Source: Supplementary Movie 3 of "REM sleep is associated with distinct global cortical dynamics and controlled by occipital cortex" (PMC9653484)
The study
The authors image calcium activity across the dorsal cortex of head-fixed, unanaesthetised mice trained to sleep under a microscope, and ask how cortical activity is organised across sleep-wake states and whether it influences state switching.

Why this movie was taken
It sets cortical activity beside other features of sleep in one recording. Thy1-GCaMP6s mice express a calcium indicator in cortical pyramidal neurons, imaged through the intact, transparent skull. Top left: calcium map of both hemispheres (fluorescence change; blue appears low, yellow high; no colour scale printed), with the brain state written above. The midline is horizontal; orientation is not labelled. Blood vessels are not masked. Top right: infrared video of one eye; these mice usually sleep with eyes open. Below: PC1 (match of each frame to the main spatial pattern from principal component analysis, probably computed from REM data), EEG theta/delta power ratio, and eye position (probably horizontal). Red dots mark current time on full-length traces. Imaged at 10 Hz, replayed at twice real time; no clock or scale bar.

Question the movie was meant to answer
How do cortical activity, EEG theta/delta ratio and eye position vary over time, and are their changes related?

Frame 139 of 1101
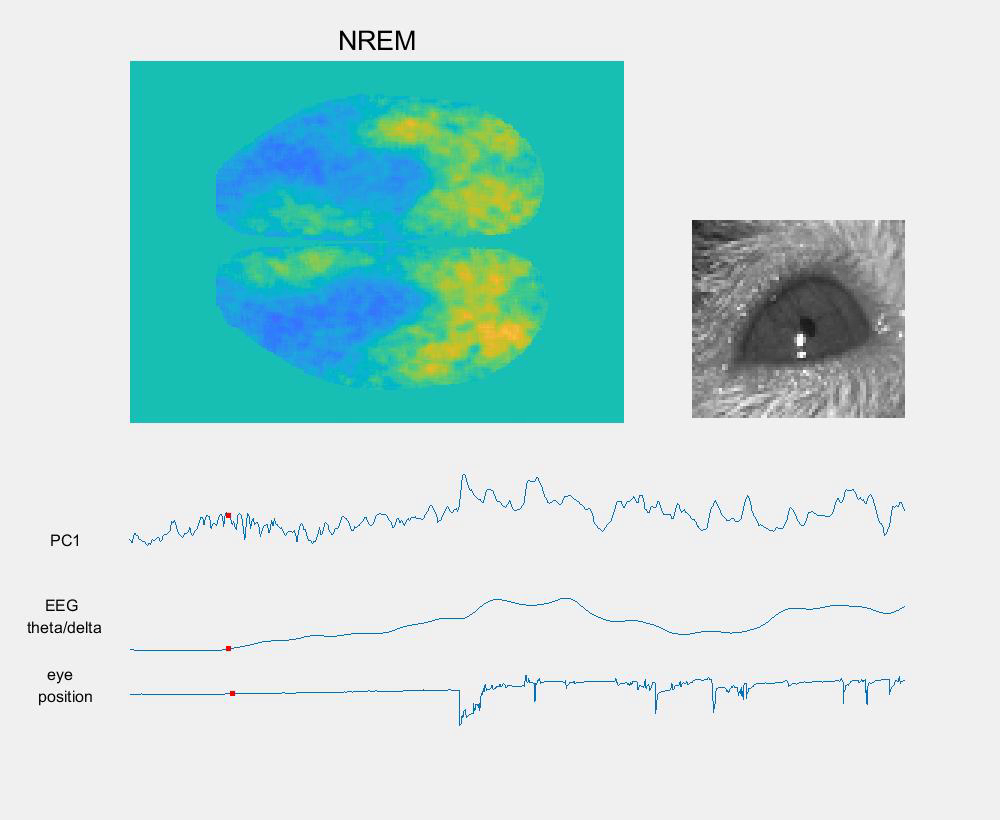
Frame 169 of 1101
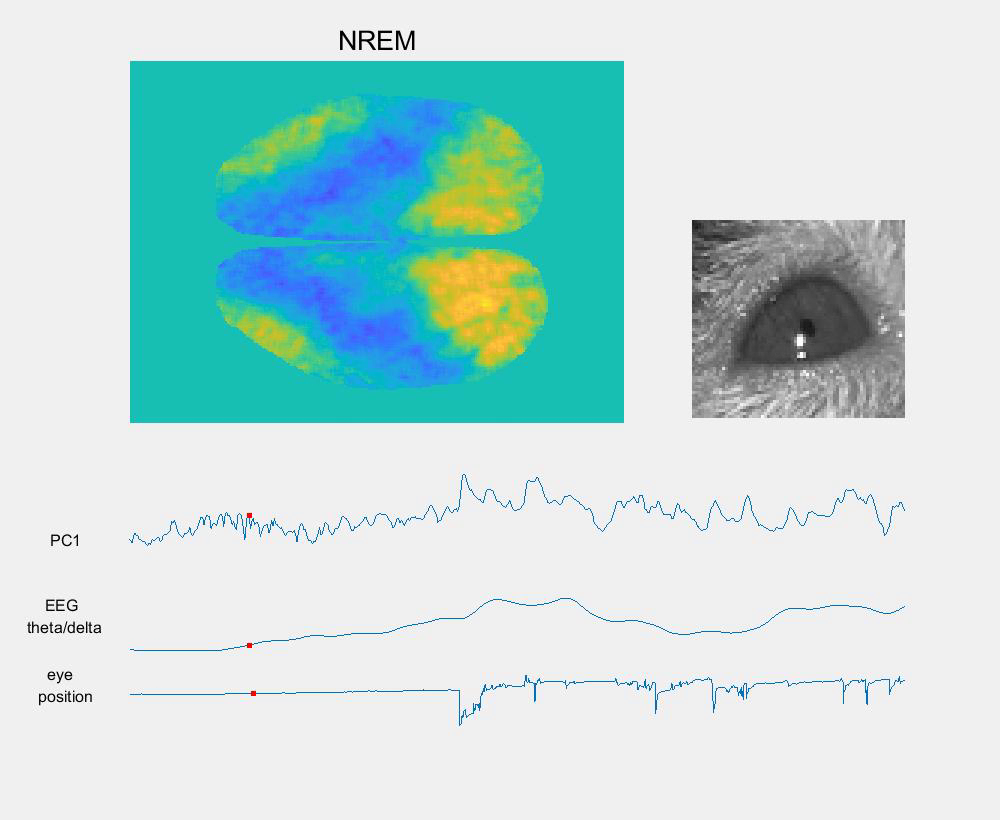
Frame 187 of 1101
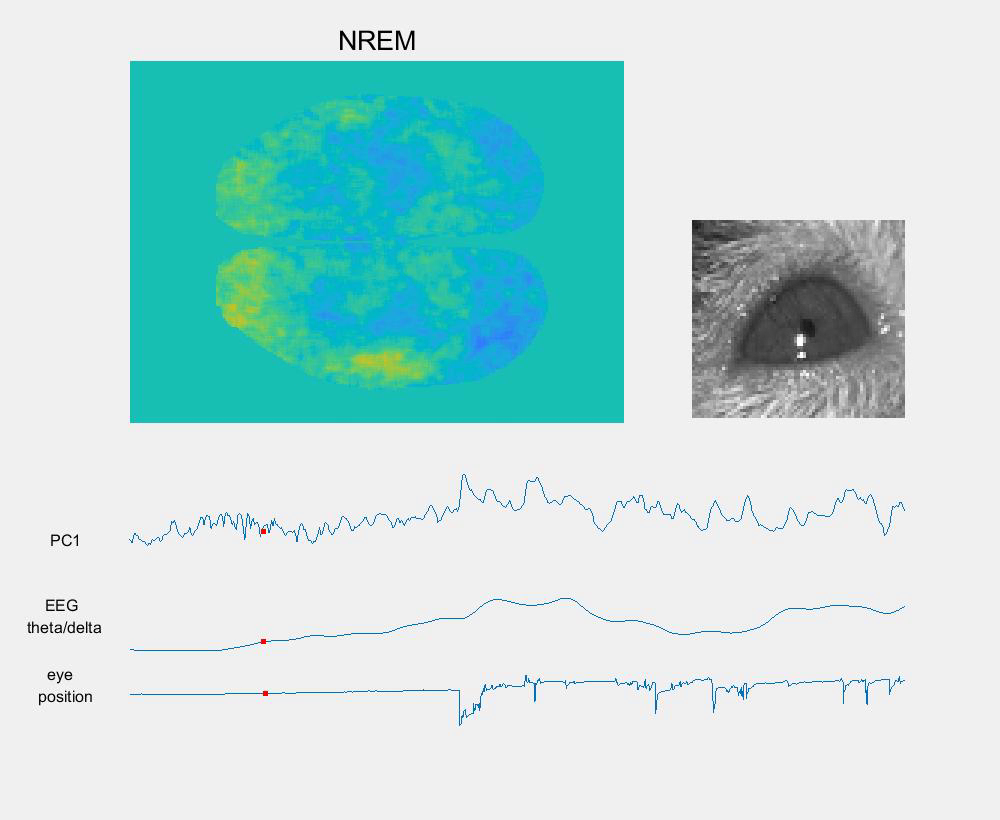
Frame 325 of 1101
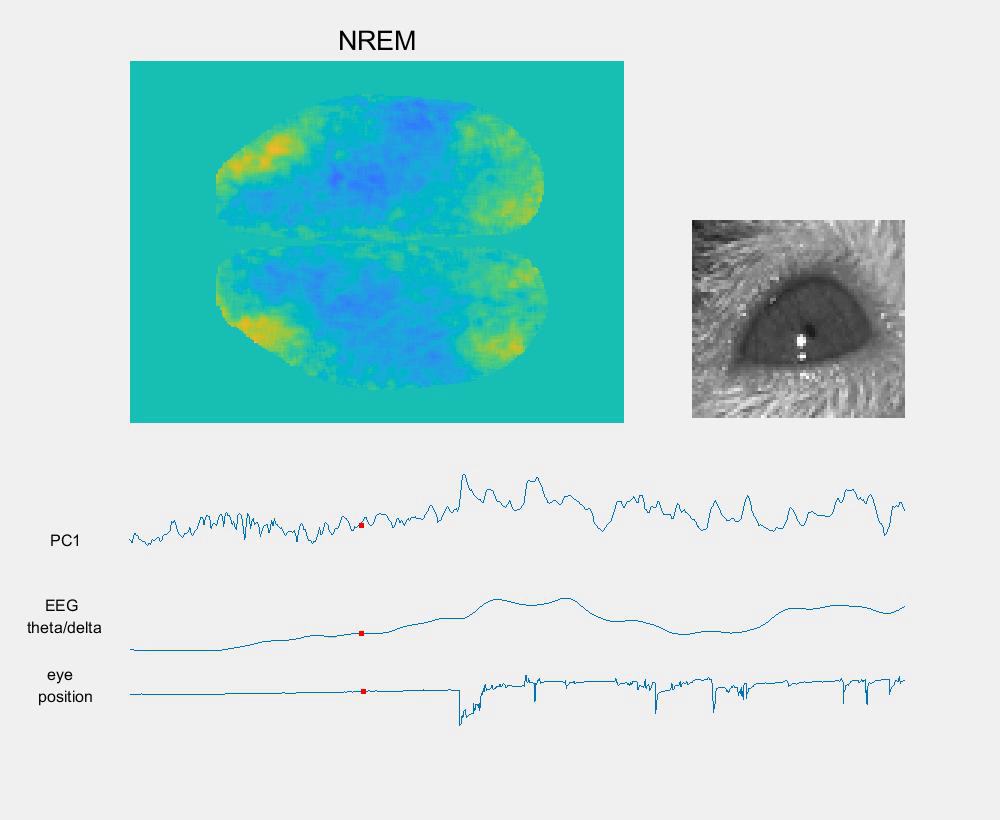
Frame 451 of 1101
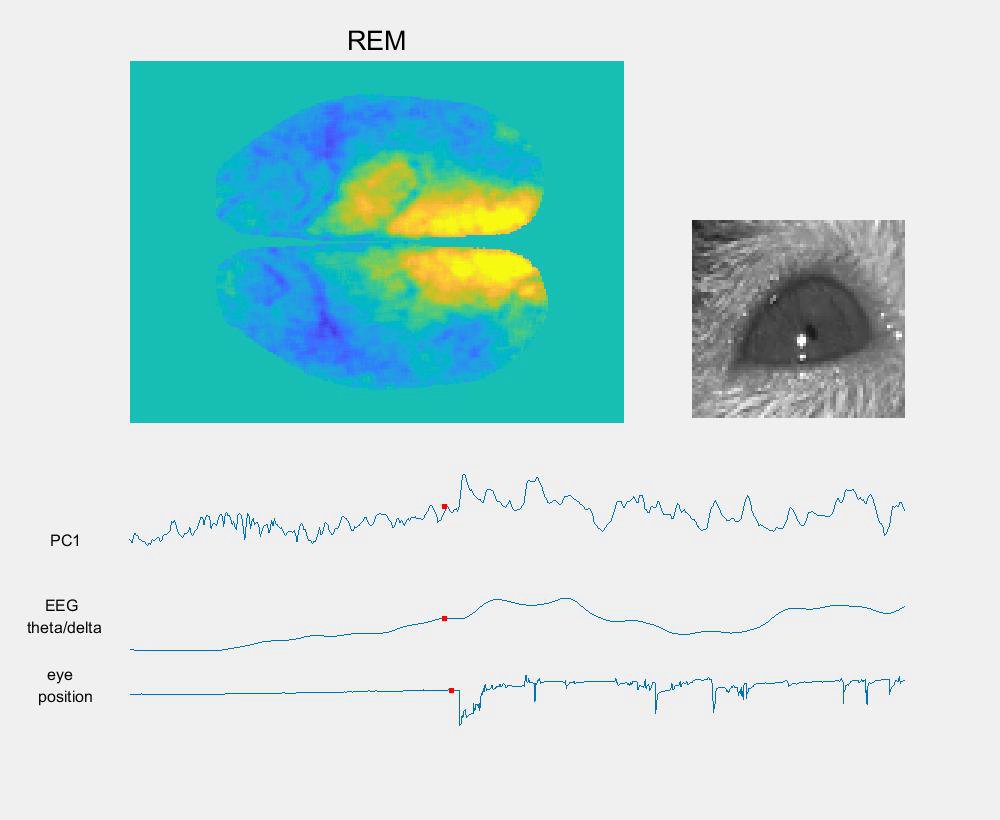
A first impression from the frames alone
One lateral site in one hemisphere activates repeatedly in both NREM and REM, twice as the retrosplenial core collapses. Seen: a lateral patch at nearly the same place in the same hemisphere is active at 95 and 187 in NREM and at 659-661 and 1067-1069 in REM. In REM it appears as the posteromedial core falls to the cortical average. The other hemisphere can show lateral activity too (220, 251, 898), so the bias is not absolute. Inference: a fixed one-sided site recurring across states suggests a sensory input from one side, such as sound, whisker or skin contact, or a locally excitable spot. In REM such input might briefly displace the retrosplenial mode without waking the animal. Subtraction of the cortex-wide signal may merely unmask the patch when the core falls.

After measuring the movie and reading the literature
Lateral sleep patch is mostly two-sided
A patch that seemed to light up on one side of the sleeping mouse's cortex usually has a weaker or slightly later partner on the other side, and it accompanies only 2 of the 8 dips in REM-type activity in this movie.

The first reader saw a lateral patch recurring in one hemisphere and suggested a one-sided input or excitable spot that displaces the retrosplenial REM pattern. The tests this cause needs (raw signal, stimulus record, EMG) cannot be run from the movie. What can be tested is whether the patch is fixed, one-sided and tied to core collapse.

The patch is real at the named frames, weak at 95 and 187 and clearer at 661 and 1067. Frame 95 is the tail of a larger, two-sided event. The peak moves along the cortex, so it is not a fixed spot.

One-sidedness is only partial. The mirror site follows: sides correlate at 0.64 in NREM and 0.54 in REM, burst counts are nearly equal, and some REM bursts begin on, or stay on, the upper side. Evidence the other way is real: in Movie 3 the lower site exceeds the upper at 8 of 8 REM core troughs, by a small margin, and its rise passes a shift test where the upper does not at x=70. This bias is not significant over the movie, changes sign with site choice, and is not repeated in Movie 4.

The link with core collapse holds at 2 of 8 REM troughs in Movie 3, 1 of 5 in Movie 4, and 0 of 1 in each of Movies 2 and 5. In all 3 positive cases both sides rise. Trough-related rises also occur at anterior-lateral sites, so the patch is not specific. Global signal removal forces part of the inverse relation; troughs of similar fall without the patch show that it does not explain everything.

The most economical reading is the bilateral sensorimotor sleep pattern with variable balance. The source paper shows it in PC2, in mirrored lateral REM clusters and as the REM-opponent state; its authors acknowledge one-hemisphere events. Mirrored spontaneous sensory activity is also reviewed elsewhere, mainly under anaesthesia. The cortical area remains inferred.

One small lead is left. The 3 dips with lateral activation are the 3 fastest of 15. This was found after the fact, in probably one mouse, and subtraction could produce it. It does not rescue the original interpretation, which should score low.

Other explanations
Probabilities are for the main cause.
1. Unmasking by global signal removal, about 15%. For: mean pinned near zero, regression stated in Methods, lateral residuals after fitting the core only z 1.0 and 1.7 (lower) and 0.8 and 1.5 (upper). Against: the core falls as far at 813 and 911 (by 0.83 and 0.82) without the patch (lower -0.06 and -0.05).
2. One-sided sensory input or locally excitable spot, about 8%. For: 8 of 8 trough differences lower-sided in Movie 3; earlier lower onset. Against: peak moves, mirror site follows, burst counts equal, bias changes sign by x=75 and is not repeated in Movie 4. No stimulus was applied, by the Methods; incidental touch or sound is unrecorded.
3. Brief arousal, about 5%, EMG untested. For: the paper shows PC1-REM falling after NREM microarousals, n=64. Against: that change takes seconds and was measured in NREM; eye-video motion is low at 647-675 (1.2-3.5; REM median 4.6). Motion of 13.5 and 13.7 at 1055 and 1073 fits it.
4. Haemodynamic, vessel or motion artefact, about 2%. Vessels are unmasked and no 405 nm channel accompanies this movie; the patch is broad and not vessel-shaped.

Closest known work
PMC9653484 (opened): nearest. Same data and same bilateral sensorimotor pattern opposed to the REM pattern; one-hemisphere events conceded in peer review. Left over: which REM dips carry lateral activation.
PMC5174115 (opened, passages): review of mirrored and region-specific spontaneous activity in mouse sensory cortex, with synchrony between sides depending on the corpus callosum. Differs: adult voltage-dye data are slow waves under light anaesthesia, not REM.
PMC7026117 (not opened, abstract opening): spontaneous limb and barrel sensory motifs by voltage dye; about stress, not REM.
PMC4923135 (not opened, abstract): global regression may create spurious negative correlations; human fMRI.

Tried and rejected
Lateral site leading the core: lower cross-correlation peaks at zero lag; a small lower rise at 647-657 precedes the abrupt fall but overlaps a slow core decline. Consistent side lead: REM correlation peaks with lower 2 frames ahead (0.55 vs 0.54), NREM at zero to 2 frames the other way (0.64, 0.63), so no firm lead. Specificity: trough-related rises are as large or larger at anterior-lateral sites on both sides. Movie 4 as the same clip as Movie 3: no matching segment (best mean r 0.68). Movie 1 crop failed. My first draft said troughs show no side bias; a check corrected that. Changing the site from x=60 to 75 changes bias size and sign.

